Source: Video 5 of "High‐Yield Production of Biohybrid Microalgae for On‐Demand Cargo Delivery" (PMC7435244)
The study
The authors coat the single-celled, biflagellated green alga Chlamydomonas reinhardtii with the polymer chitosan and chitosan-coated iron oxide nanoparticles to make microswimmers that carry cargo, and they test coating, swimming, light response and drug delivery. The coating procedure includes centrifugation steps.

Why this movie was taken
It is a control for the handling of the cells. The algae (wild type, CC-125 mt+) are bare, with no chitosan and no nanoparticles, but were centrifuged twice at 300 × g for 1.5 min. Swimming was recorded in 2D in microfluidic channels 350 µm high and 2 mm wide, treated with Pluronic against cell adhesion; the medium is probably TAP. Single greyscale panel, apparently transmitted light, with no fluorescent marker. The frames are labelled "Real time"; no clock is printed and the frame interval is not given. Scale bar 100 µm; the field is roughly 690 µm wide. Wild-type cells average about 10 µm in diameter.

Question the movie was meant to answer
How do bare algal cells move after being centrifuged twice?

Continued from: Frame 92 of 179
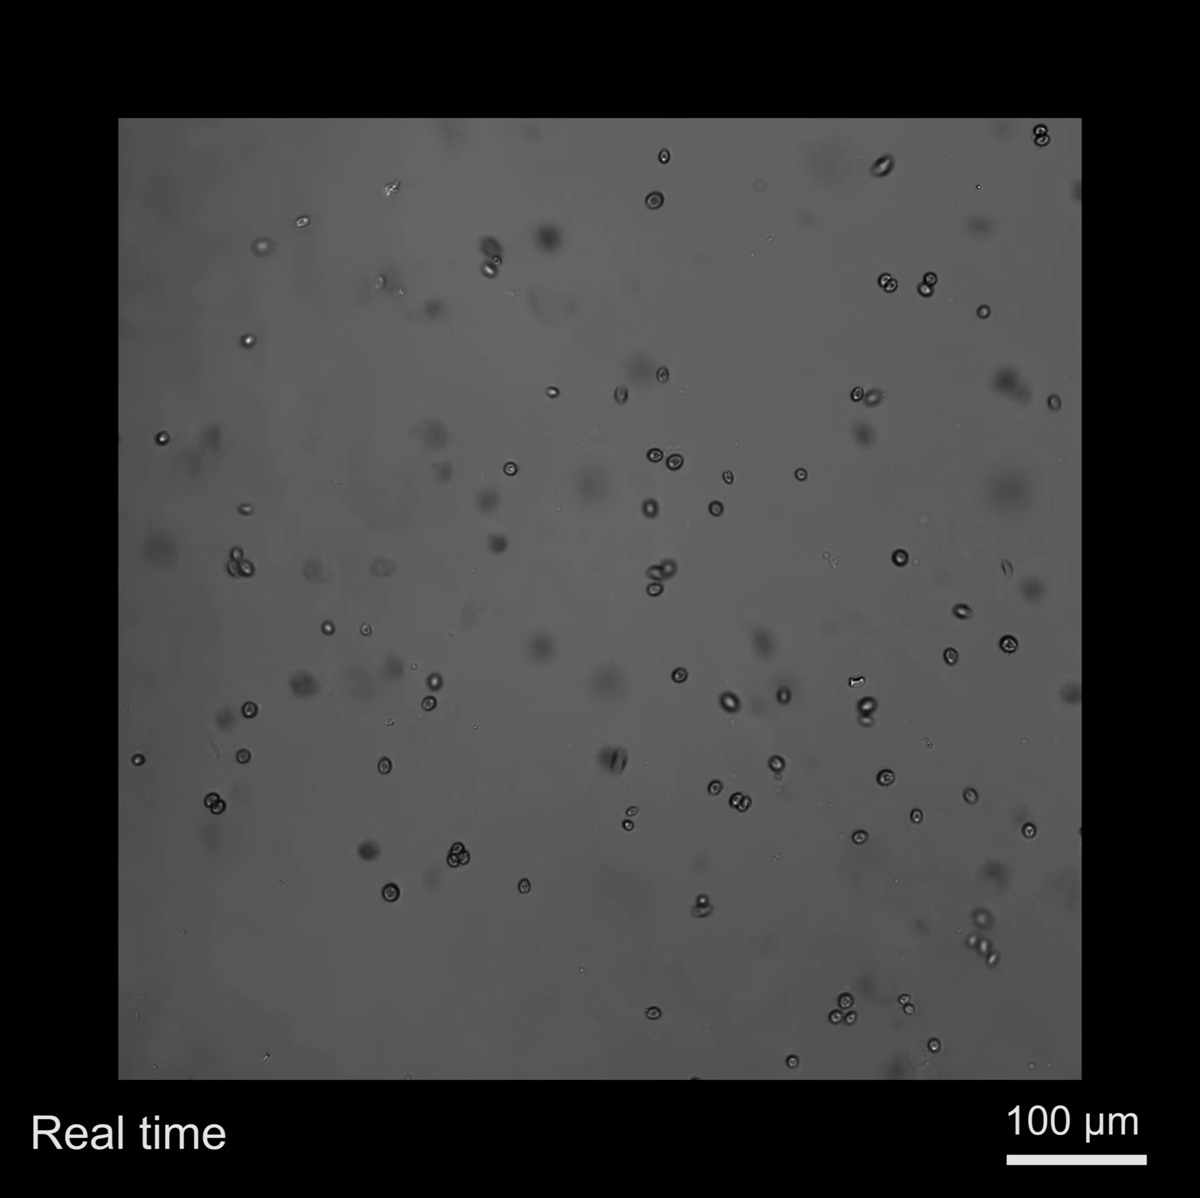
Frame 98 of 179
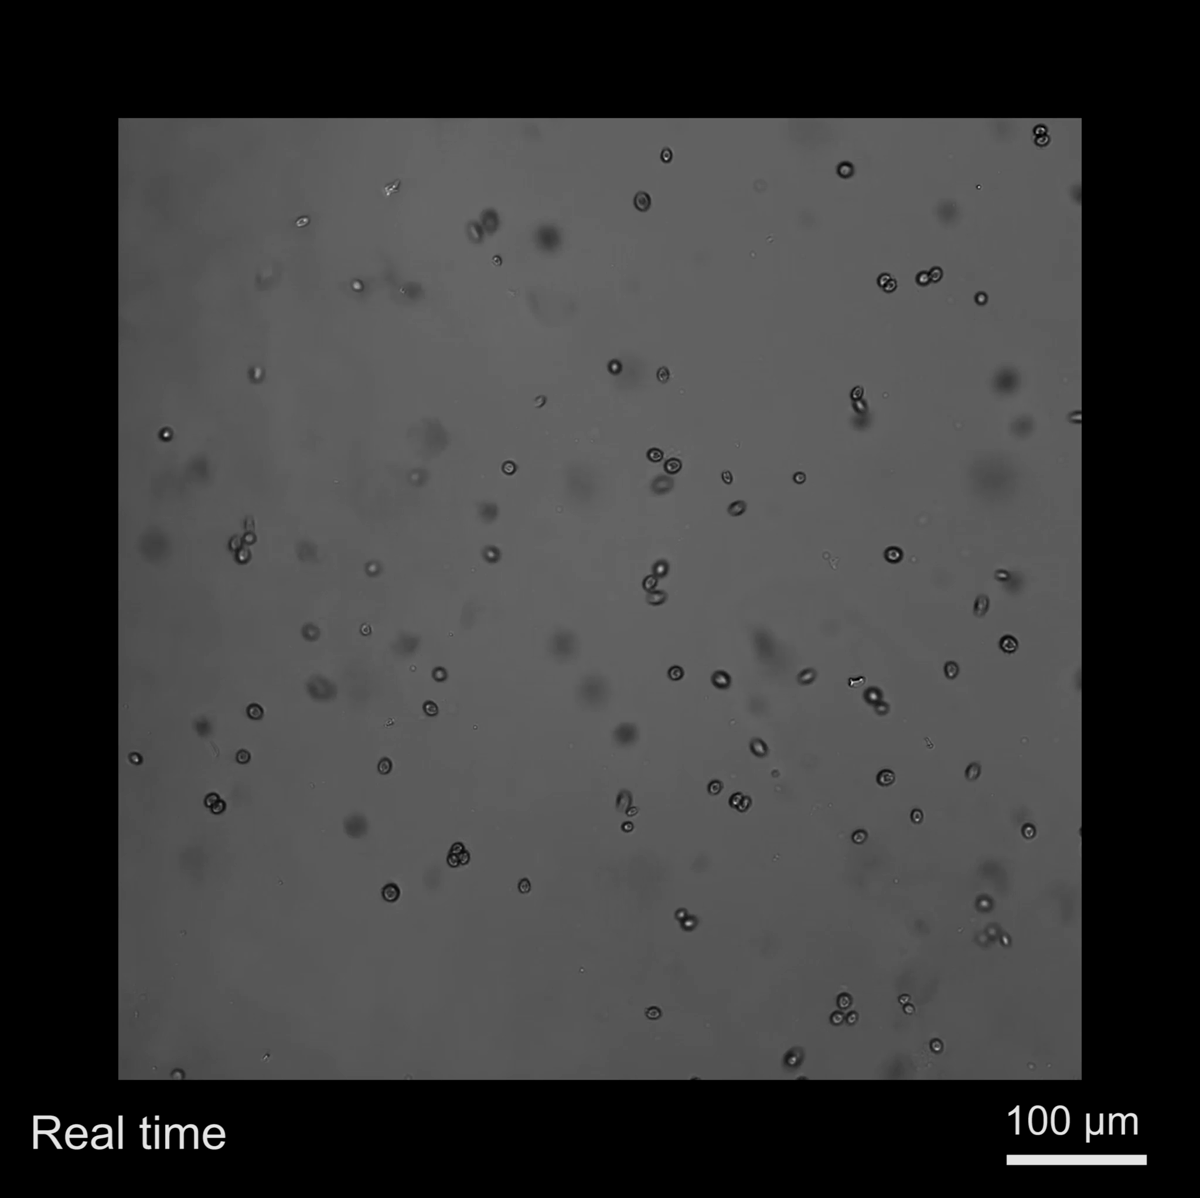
The swimmers keep generating their own motion, and two overlapping cells show it most clearly: they come apart on nearly opposite headings, one travelling about 30 µm into focus and the other about 20 µm while remaining blurred. They were probably stacked in depth rather than attached, and no shared current could send them opposite ways.

The central rotor also stays active. Its outer cell swings roughly 150° in the same sense as before, around a partner that shifts only about 5 µm. A third cell close by sharpens without obviously joining, so its attachment is unclear.

Free cells still cover up to about 27 µm. One turns from a sideways oval to round to an upright oval along a curved path, which fits body reorientation during helical swimming. Another passes over a still cell and emerges beside it without displacing it.

Two trios and many single cells remain fixed, so motility persists in only part of the population.

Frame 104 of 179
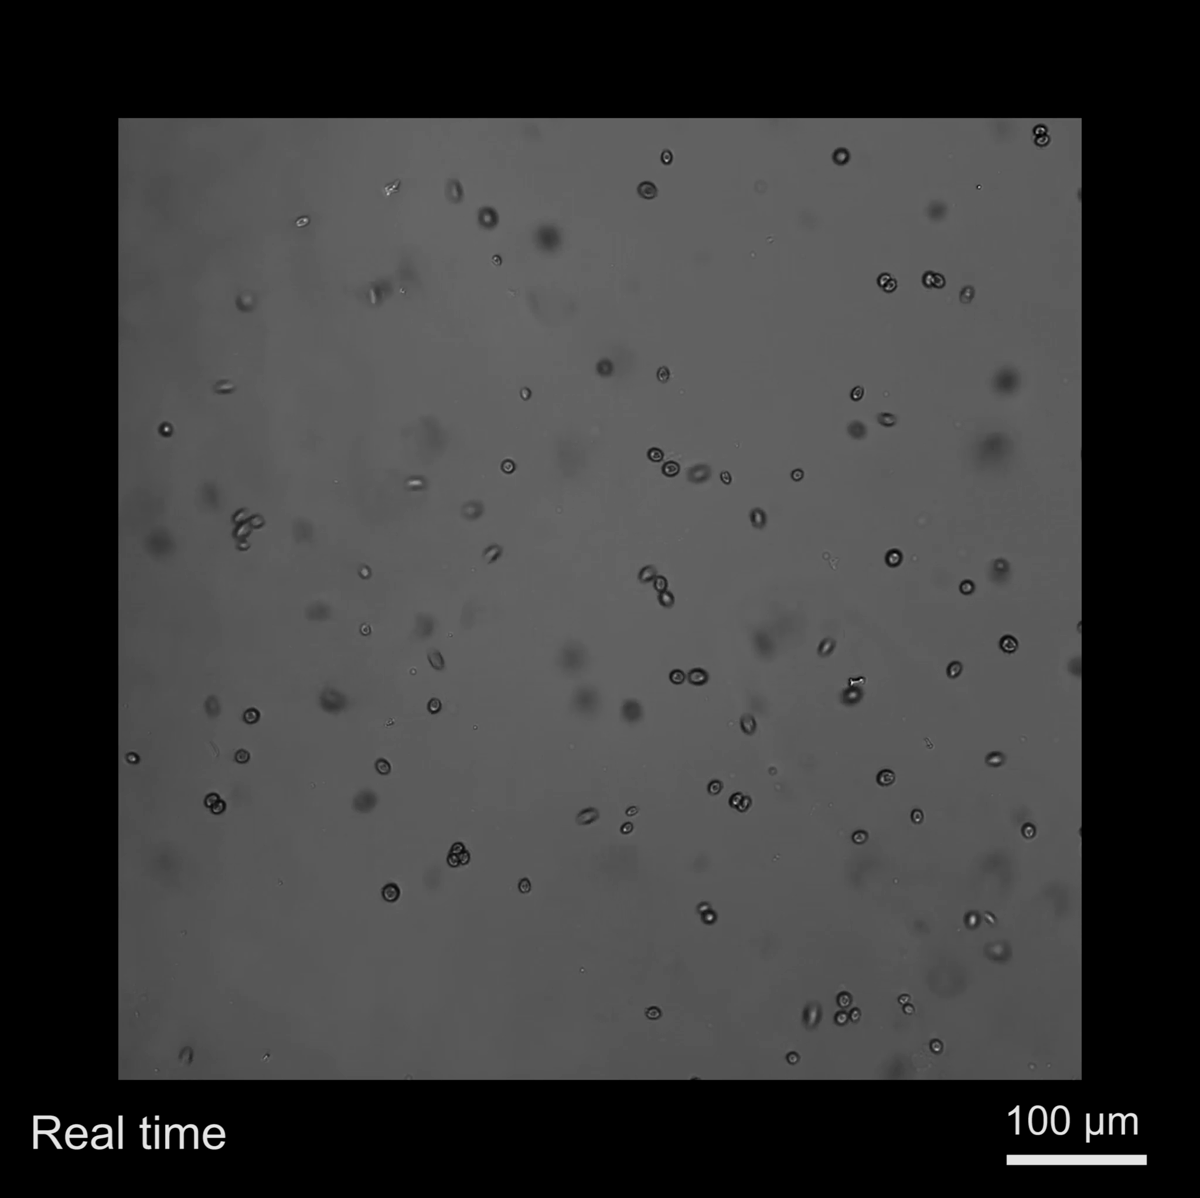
The central rotor keeps turning while a third cell moves through it. The outer cell swings about 150° around its partner, which shifts only about 7 µm. The newcomer passes from one flank of that partner to the other in steps of up to about 7 µm per recorded image, close to a free swimmer's pace. Before this interval it had held its place while the outer cell turned, so it is more likely passing at another depth or in brief contact than carried round by the pair. Attachment is not shown.

Elsewhere swimming resolves apparent clusters. One cell leaves a still cell it had overlapped, travelling about 31–34 µm, and others move off from still neighbours by about 22 and 28 µm on different headings. These were probably stacked in depth or only loosely in contact. Conversely, one swimmer advances about 16 µm to lie close beside a stationary cell, so new "pairs" can arise by chance encounters well after handling. Cluster counts from single frames therefore overstate clumping.

A compact trio and many single cells remain in place, and the fastest swimmers show no slowing.

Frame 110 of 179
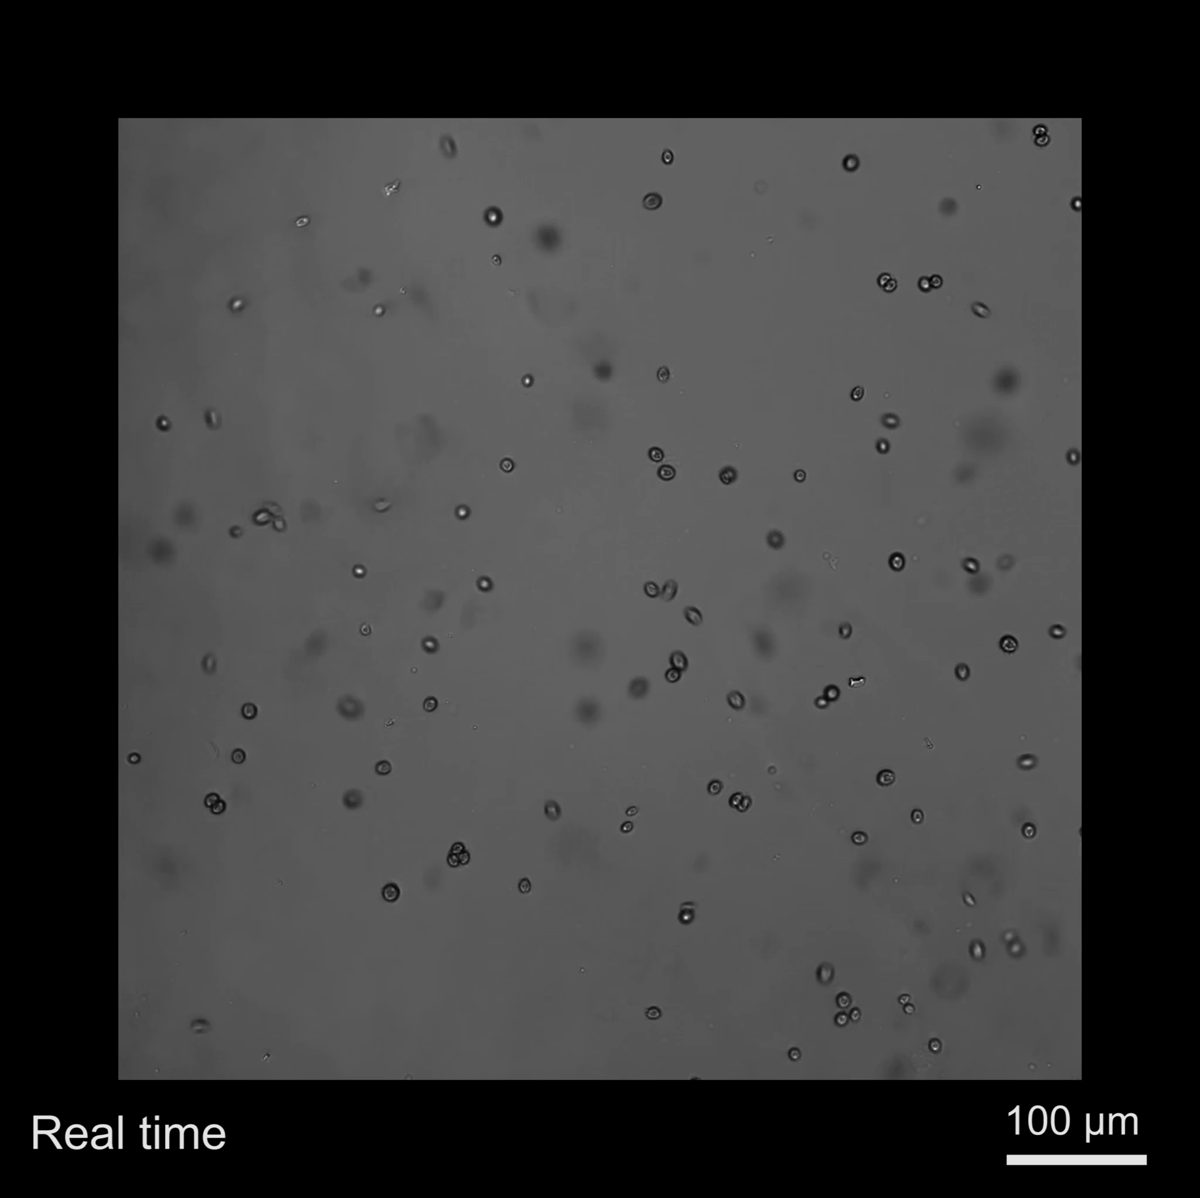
The third cell beside the central rotor swims off under its own power, travelling about 23–26 µm to end roughly 35 µm from the pivot. The original outer partner meanwhile swings about 145° in its usual sense around a cell that shifts only about 7 µm. The persistent rotor is therefore best read as a pair, with the third cell a passing swimmer that was held briefly if at all.

The motile trio advances about 17 µm and leaves a fourth, neighbouring body behind, which supports attachment among the three but not with the fourth. Just below the rotor, a swimmer curves from the side of a still cell to above it, overlapping it on the way; it may be touching it or passing at another depth.

Free cells still cover up to about 30 µm on unrelated headings, while the compact trio, several pairs and many single cells remain fixed. Motility shows no visible decline.

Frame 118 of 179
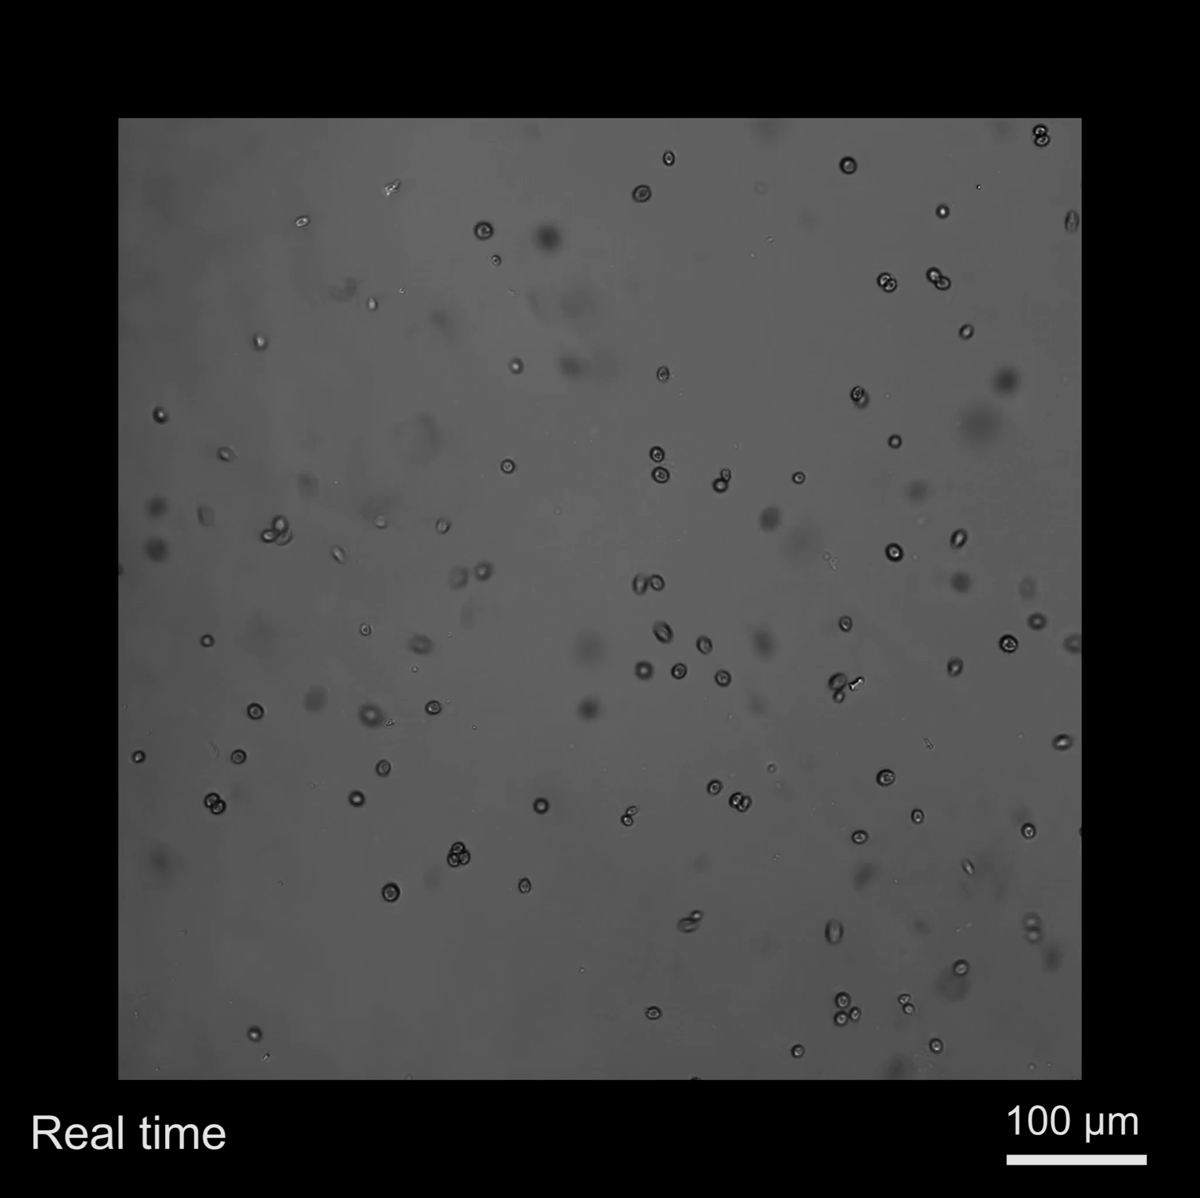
The swimmers hold their pace: the fastest free cell covers about 39 µm, but over eight frames rather than six, so the rate per frame is essentially unchanged. Below the rotor, the swimmer that had overlapped a still cell leaves it, travelling about 24 µm. It was therefore passing or only briefly in contact. A neighbouring swimmer goes the opposite way by about 22 µm, which again rules out a shared current.

The rotor's outer cell swings through roughly 180° in one sense while its partner shifts only about 6 µm, so thrust still becomes torque. Two apparent single or half-hidden cells now show two bodies each. They are probably pairs tipping out of the viewing axis, though cells crossing in depth could look the same. Conversely, a swimmer travels about 26 µm to overlap a still cell, creating another chance pair.

The compact trio and several still pairs stay fixed, so motility remains partial but undiminished.

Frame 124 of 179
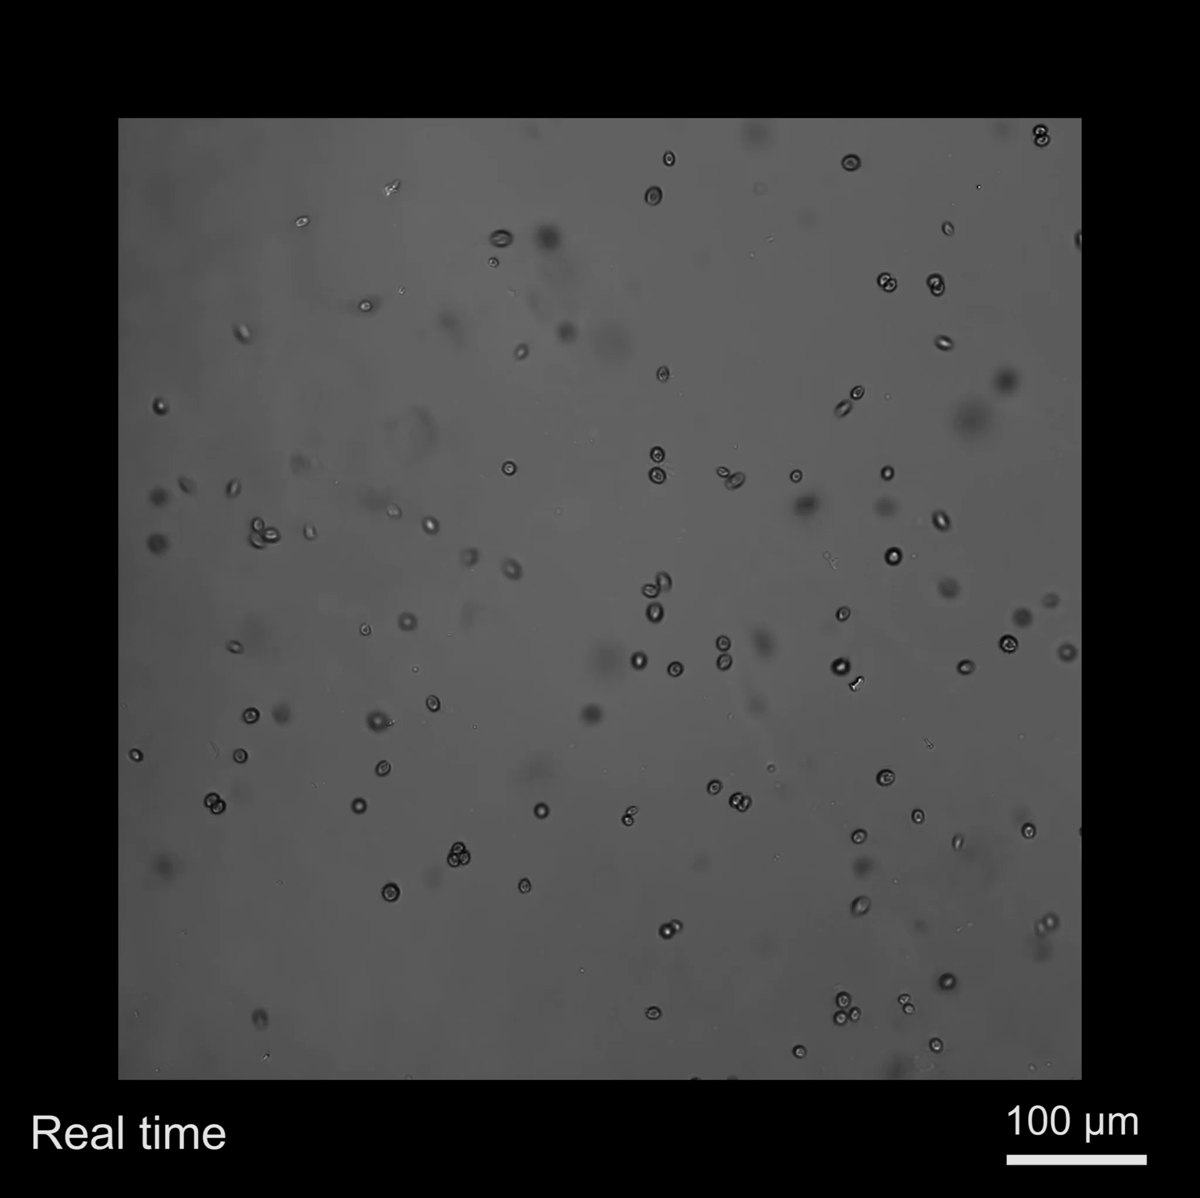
The algae remain under power, and overlaps keep making and undoing apparent pairs. One swimmer passes fully over or under a still cell and emerges on another side, its centre now about 15 µm away, while the still cell is undisturbed. They were crossing in depth or only briefly in contact. Beside the rotor, two other free cells converge to lie about 13 µm apart, and a third swims about 12–15 µm to come close to the rotor; proximity alone again says little about attachment.

True pairs behave differently. The rotor's outer cell swings roughly 150° in one sense while its partner shifts about 7 µm, and another pair travels about 15 µm still joined. The motile trio advances only about 8–10 µm, but it turns as one unit through roughly 85° clockwise in the plane, its members keeping their order. It is therefore probably steering round a tight bend rather than slowing or diving out of the plane.

Free swimmers still cover up to about 27 µm on unrelated headings, whereas the compact trio and several pairs stay fixed. Motility is sustained, but not universal.

